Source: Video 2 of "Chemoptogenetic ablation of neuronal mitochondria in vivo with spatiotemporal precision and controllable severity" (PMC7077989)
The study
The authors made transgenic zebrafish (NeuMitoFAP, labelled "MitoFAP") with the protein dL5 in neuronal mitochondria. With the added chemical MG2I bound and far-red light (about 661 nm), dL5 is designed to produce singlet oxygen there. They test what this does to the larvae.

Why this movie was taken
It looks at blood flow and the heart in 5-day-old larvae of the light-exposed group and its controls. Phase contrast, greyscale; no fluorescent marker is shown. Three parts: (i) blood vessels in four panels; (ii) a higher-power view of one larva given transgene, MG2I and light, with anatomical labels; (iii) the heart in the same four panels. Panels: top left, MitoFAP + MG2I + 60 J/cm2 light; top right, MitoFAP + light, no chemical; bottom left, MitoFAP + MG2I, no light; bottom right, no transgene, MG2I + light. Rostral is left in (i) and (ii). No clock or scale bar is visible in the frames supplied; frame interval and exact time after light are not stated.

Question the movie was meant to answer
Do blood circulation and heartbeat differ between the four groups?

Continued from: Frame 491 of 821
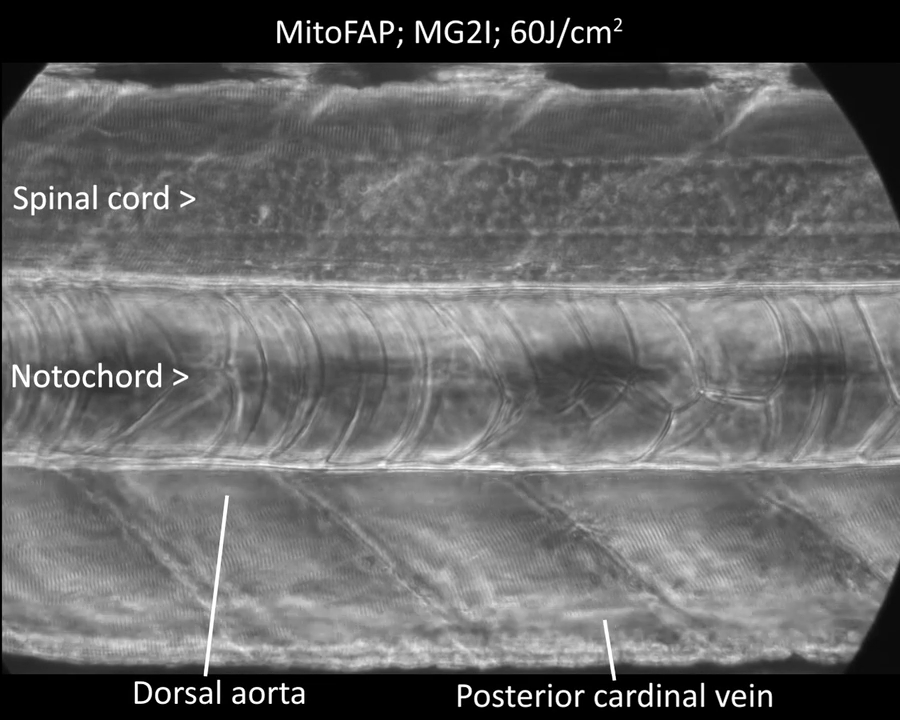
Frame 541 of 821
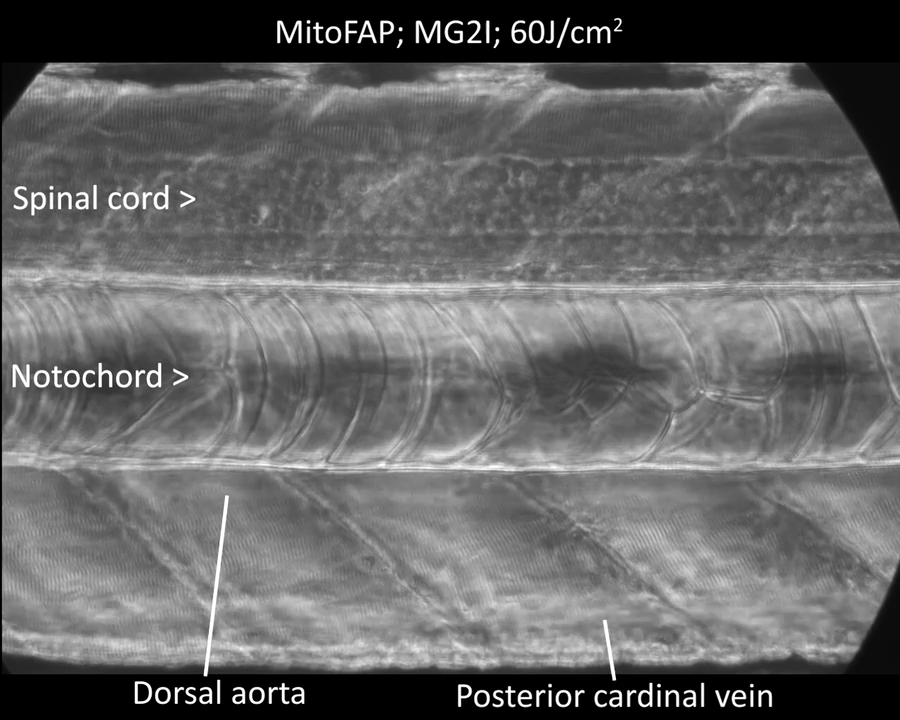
Blood keeps flowing through the treated larva's trunk, with no sign of stalling over this interval. Streaks along the posterior cardinal vein still move headward at about the same pace as before, and none stays put as a packed, stationary red cell would. The overlying sarcomere banding and the notochord cell borders remain in register, so muscle contraction or body movement is not the cause.

Red cells also continue down an intersegmental vessel toward the vein. Softer shading just beneath the notochord comes and goes where the dorsal aorta is labelled; over this shorter interval its direction is not clear, but blood could not go on draining through the vein without arterial supply, so the heart is still driving the circuit.

The pace neither falls nor rises with time, which argues against a flow that is failing. The spinal cord grains hold position, with no visible progression of damage.

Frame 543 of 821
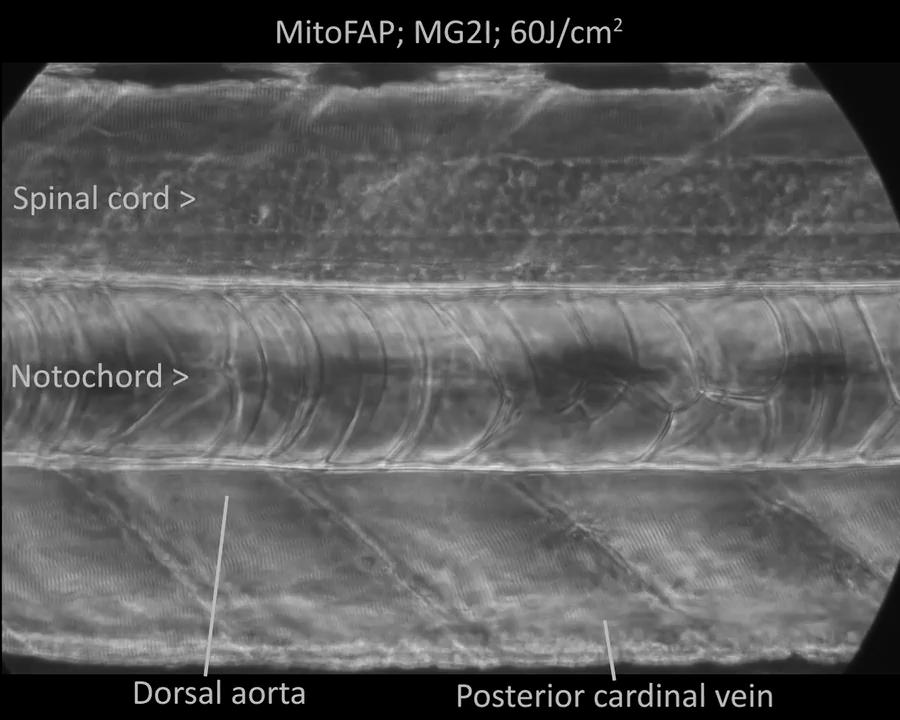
The treated larva still has blood moving through its posterior cardinal vein in these two frames. Streaks along the vein are replaced, while the notochord cell borders, sarcomere banding and the ring-like body beside the muscle boundary stay in place, which fits red cells passing behind still muscle. The whole picture, captions included, is beginning to fade, so the dimmer tissue and softer shading beneath the notochord do not mean the aorta has slowed or emptied.

This close view therefore ends by excluding circulatory arrest in this larva: blood returned headward in the vein and red cells descended through an intersegmental vessel, in a trunk whose notochord and muscle stay ordered. It has no control at this power, so the group comparison rests on the four-panel view, where the controls' blood moved no faster. The spinal cord grains are unchanged, and whether they reflect neuronal injury is still open.

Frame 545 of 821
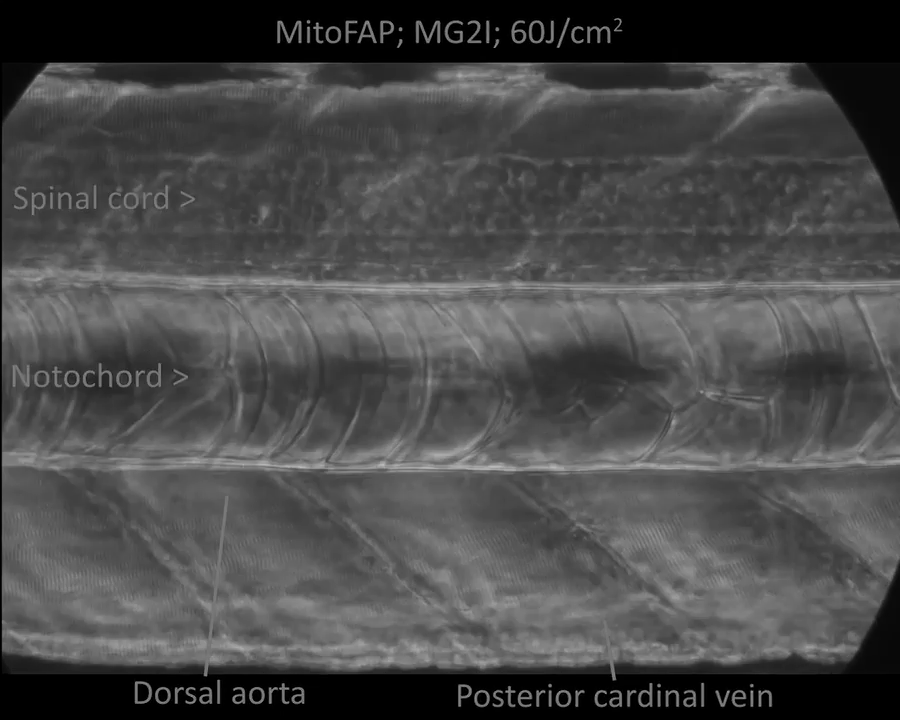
Blood still moves in the treated larva's posterior cardinal vein as the fade deepens. Once the even dimming is allowed for, the streaks along the vein change between these two frames as much as they did at full brightness, and the muscle and notochord change far less, so the fade alone does not explain it.

The rest of the trunk shows no biological change. Notochord cell borders, muscle boundaries and the ring-like body beside one of them hold their positions, so the trunk neither contracts nor shifts. Sarcomere banding and spinal cord grains soften together with the captions, so muscle is not losing its order and neurons are not clearing. The heart is still the direct test of how pumping compares with the controls.

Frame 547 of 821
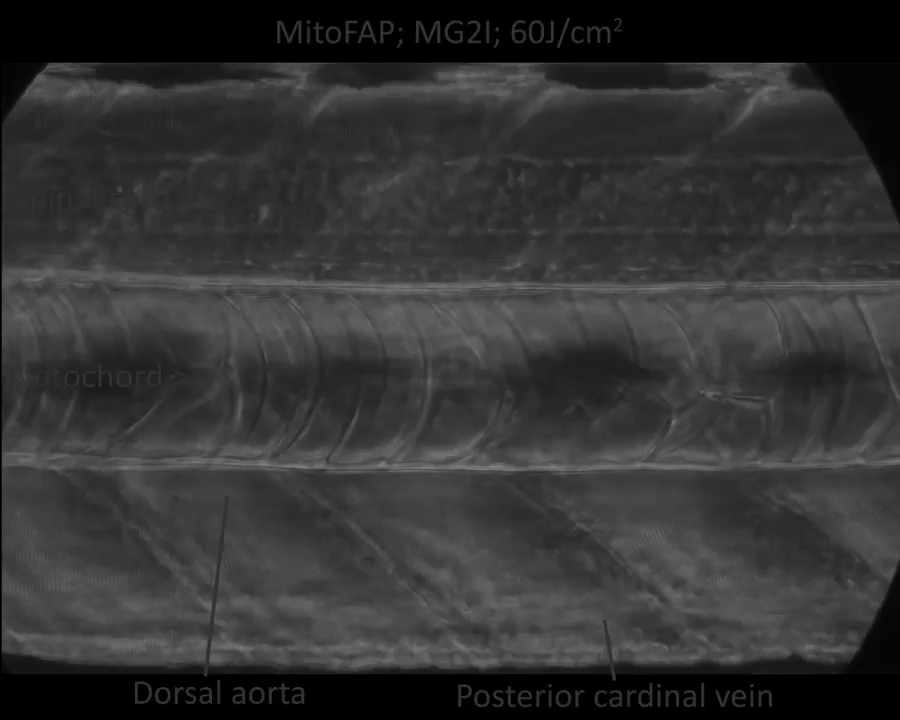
The treated larva shows no structural change over these two frames, and blood in its posterior cardinal vein is still moving: even in the dimmed picture, texture along the vein changes several times more than the muscle or notochord. The notochord sheath, the larger vacuolated cell borders and the oblique muscle boundaries stay in register. Sarcomere banding now survives mainly in a patch of ventral muscle beside one boundary, and the spinal cord grains are fainter, but the captions are disappearing too. The fade explains this better than muscle losing its order or neurons dying.

Continued flow is plausible for damage aimed at neurons: in zebrafish the heartbeat starts in pacemaker cells of the heart muscle, and the autonomic nervous system adjusts their rate (PMC5815850). Injured neurons might therefore change the rhythm without stopping circulation, which the heart view can test against controls.

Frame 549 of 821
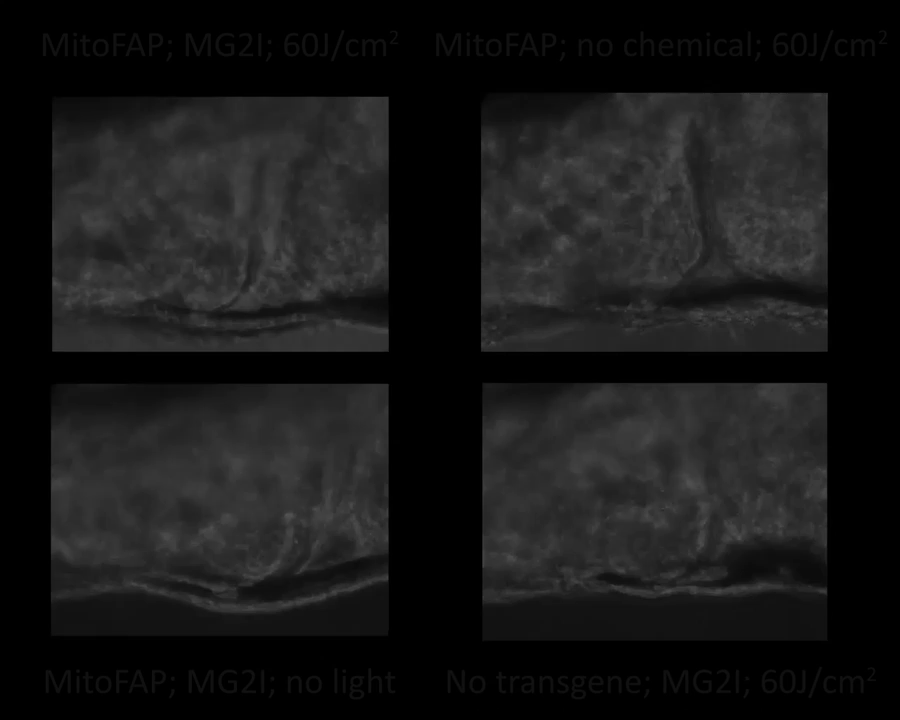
The movie has cut to the heart region of four larvae, one per group, so the difference from the previous frame is not a biological change. At 5 days the zebrafish heart lies in the pericardial cavity just inside the ventral body wall; the atrium fills the ventricle, which ejects blood through the bulbus arteriosus toward the gills. Here a thin body wall bounds each larva, and the dark gap inside it is probably pericardial fluid space, though pigment could darken it too. The pale curved bands and clefts above may be chamber walls or the junctions between chambers.

The treated larva's gap is narrow, with no obvious sign of the swelling that often accompanies heart failure in larvae. Differences in outline between groups could reflect the phase of the beat, the viewing angle or focus. The picture is still fading in, and beating cannot be judged yet; repeated inward and outward movement of these walls would show it.

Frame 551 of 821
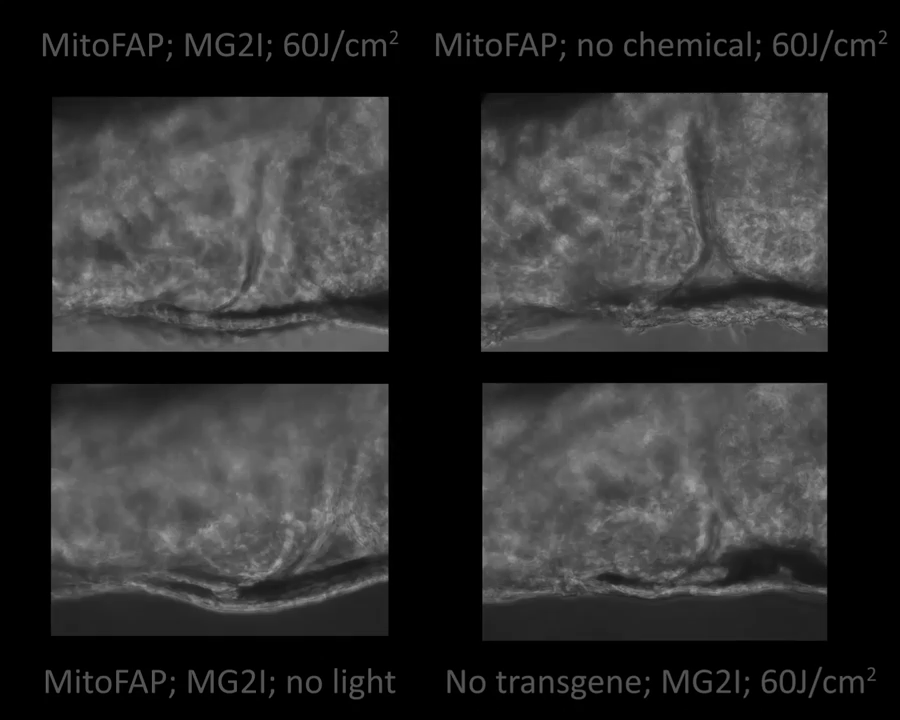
The hearts of all four larvae are probably already moving. Even over these two frames, and with the brightening allowed for, tissue in the heart region just inside the ventral body wall changes two to four times more than the tissue around it in every group. Chamber walls filling or emptying would do this, whereas the fade-in alone would brighten everything together. The treated larva's heart region changes about as much as that of the no-transgene larva.

The pale tissue beside the no-transgene larva's dark gap and the triangular patch at the foot of the no-chemical larva's cleft become visible as the picture brightens and need not have moved. Two moments cannot show a cycle, so rate and rhythm are still unknown. The clearer view still shows no obvious swelling of the treated larva's pericardial cavity. Repeated wall movement, compared across groups once the fade ends, remains the test of pumping.

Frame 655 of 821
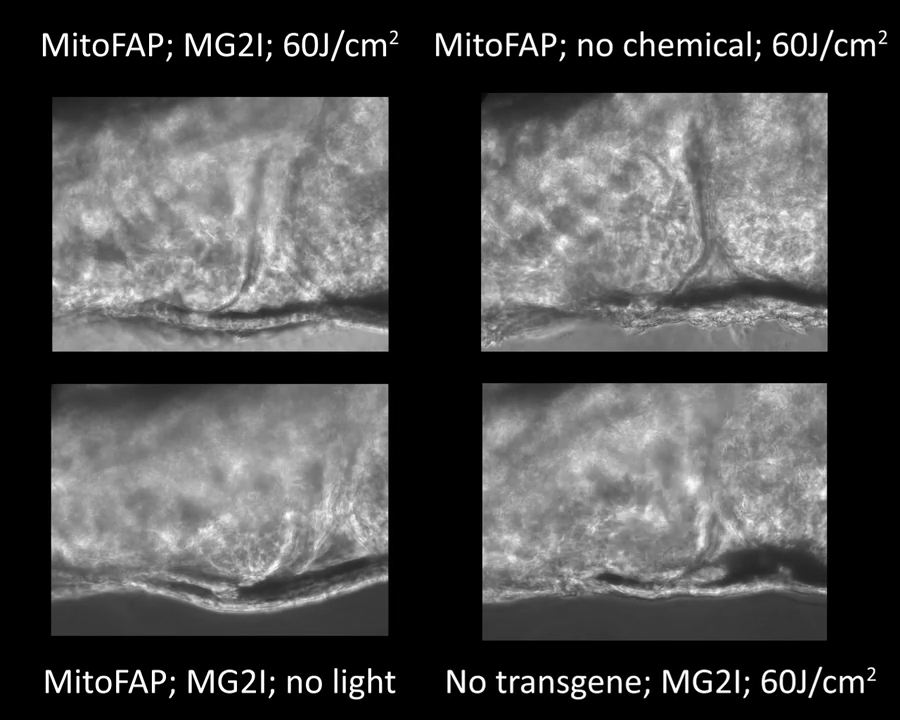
The hearts are beating rhythmically in all four larvae, including the fully treated one. At steady brightness, the chamber region inside the pericardial cavity changes shape and returns to the same outline about every 12 frames in the treated, no-chemical and no-transgene larvae and about every 13 in the no-light larva. This makes seven or eight full beats in each while the body wall stays put, as expected of chambers filling and emptying and not of a larva shifting.

In the no-light larva, a rounded, mottled mass, perhaps the ventricle, forms and blurs with every beat. In the no-chemical larva, a curved wall beside the cleft comes and goes. In the treated larva the tissue beside its cleft swells and retreats by an amount similar to the controls', so its beat is not visibly weaker. Its narrow pericardial gap does not widen. A steady beat in the treated larva agrees with the pulsing, directed blood flow in its trunk.

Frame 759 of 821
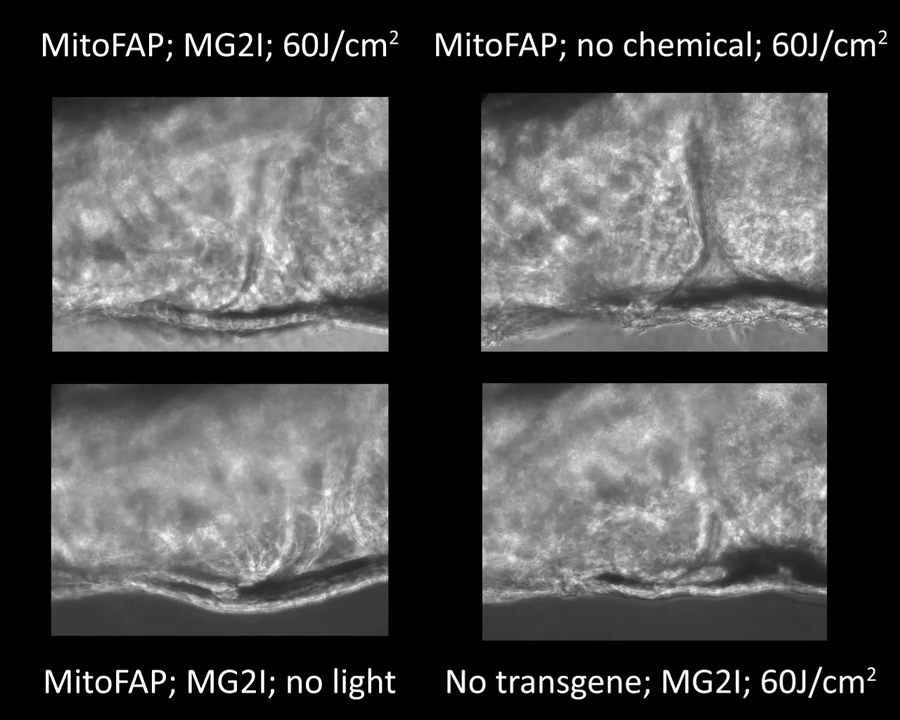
All four hearts keep a regular beat. The treated larva's heart goes through about eight more beats in this interval, the same as each control, and successive beats are almost equally spaced, so no pause, skipped beat or run of fast beats appears. The walls beside its cleft fill out and draw back in the same order each time, while the body wall stays fixed.

The controls show comparable cycles: the no-light larva's rounded, mottled mass gives way to radiating strands and re-forms, the no-chemical larva's curved wall beside the cleft comes and goes, and the no-transgene larva's mottled tissue inside its pale bands swells and recedes.

The treated pericardial gap stays narrow, and no heart weakens or slows progressively. Singlet oxygen from neuronal mitochondria has therefore not stopped pumping or visibly disturbed its rhythm in this larva, in keeping with the myocardium's own pacemaker. The volume pumped per beat cannot be read from these walls, so a modest loss of output remains possible.

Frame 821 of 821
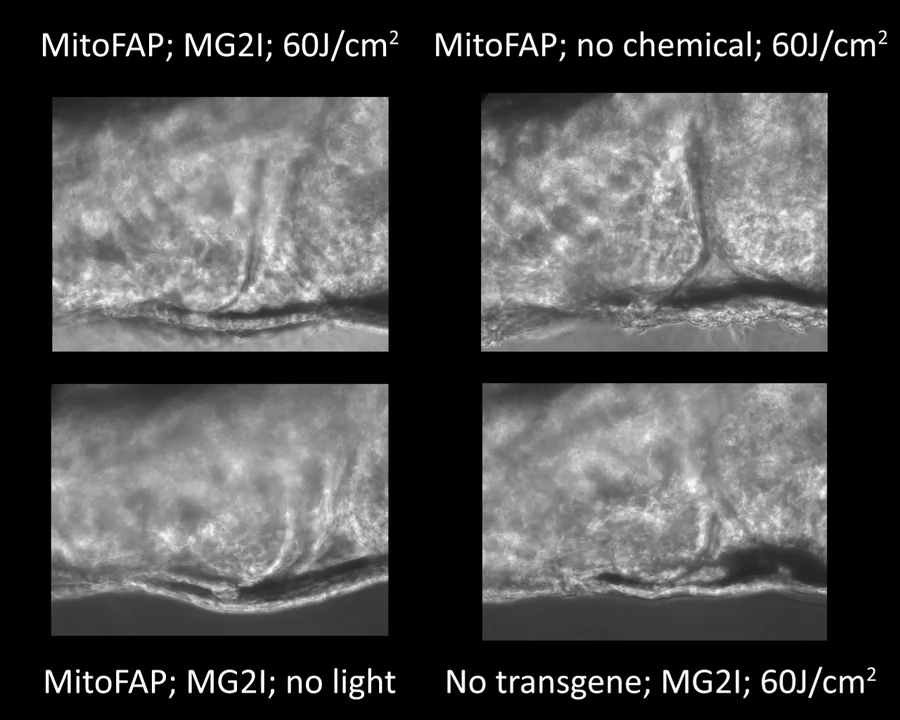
The treated larva's heart keeps beating regularly to the end of the movie, as do the three control hearts. Over the whole heart view the beat returns every 11.8 frames in the treated larva, against 12.2 in the no-chemical, 12.3 in the no-transgene and 13.2 in the no-light larva. The treated heart is thus not slower than any control; these differences are small and probably ordinary variation between animals. Its beats are evenly spaced, and their spacing does not drift as the movie goes on. The body wall and narrow pericardial gap stay fixed while the chamber tissue fills and empties.

Together with the directed, pulsing flow in the treated trunk, this rules out circulatory arrest in this larva and suggests that any neuronal damage leaves the heart's own pacemaking and contraction working. One larva per group cannot exclude a small difference in rate, and stroke volume was not visible.

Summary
In 5-day zebrafish larvae, the heart pumps red cells through the gills. The dorsal aorta carries them tailward beneath the notochord, intersegmental vessels serve the trunk, and the posterior cardinal vein returns them. The heartbeat starts in the heart's own pacemaker cells; the autonomic nervous system adjusts its rate (PMC5815850). Damage confined to neurons could therefore spare circulation. Times are frame numbers only.

In frames 1–275, all four larvae had circulating blood: headward streaks in the ventral vein and red cells descending through intersegmental vessels, in trunks whose notochord and muscle stayed ordered. Aortic flow was tailward in the controls and too blurred to call in the treated larva, but it pulsed in every group, about every 11 frames in the treated larva and 12 in the controls.

The higher-power view (277–547) shows the same recording of the treated larva, enlarged. Venous blood moved headward, single red cells descended through an intersegmental vessel, and fainter aortic streaks moved tailward.

In frames 549–821, all four hearts beat regularly, every 11.8 frames in the treated larva and 12.2–13.2 in the controls, above a steady body wall.

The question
The movie answers it: circulation and heartbeat continued in every group, and the treated larva was not visibly impaired. Its heart rhythm was regular (545 onward at steady or rising brightness, about 20 beats), its rate was no slower than any control's, and its aortic pulse matched its heart rate. Its venous streaks moved about twice as far per frame as the controls', which argues against slowing, but vessel width, depth or position could cause this.

Not answered: stroke volume, pressure, and small differences in rate, because there is one larva per panel and no time or length scale. The higher-power view has no control and is not an independent sample.

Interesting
1. The treated spinal cord is packed with small rounded grains (frames 1 and 387). Here the difference from controls is slight and may be focus. In the study's 7-day movie, however, the treated cord alone is densely granular, which raises confidence in neuronal injury to moderate. Matched focal planes, a cell-death stain and a neuronal calcium reporter would test it.

2. The treated larva's trunk muscle keeps regular, sarcomere-like banding (frames 281–541), although in the study's swimming movie five treated larvae of this age stayed still while every control group swam. Ordered muscle, flowing blood and a beating heart in a paralysed group suggest that the fault lies in neurons. Stimulating muscle directly and then through motor nerves would test this.

3. The trunk pulse and the heartbeat have nearly the same period in each group, so blood flow in the trunk reports the heart's rhythm. The treated pericardial gap also stays narrow, with no obvious swelling from heart failure (moderate confidence; viewing angle matters). Measuring beat interval, stroke volume and pericardial area in many larvae over hours would test for subtle or delayed effects, including altered autonomic control.

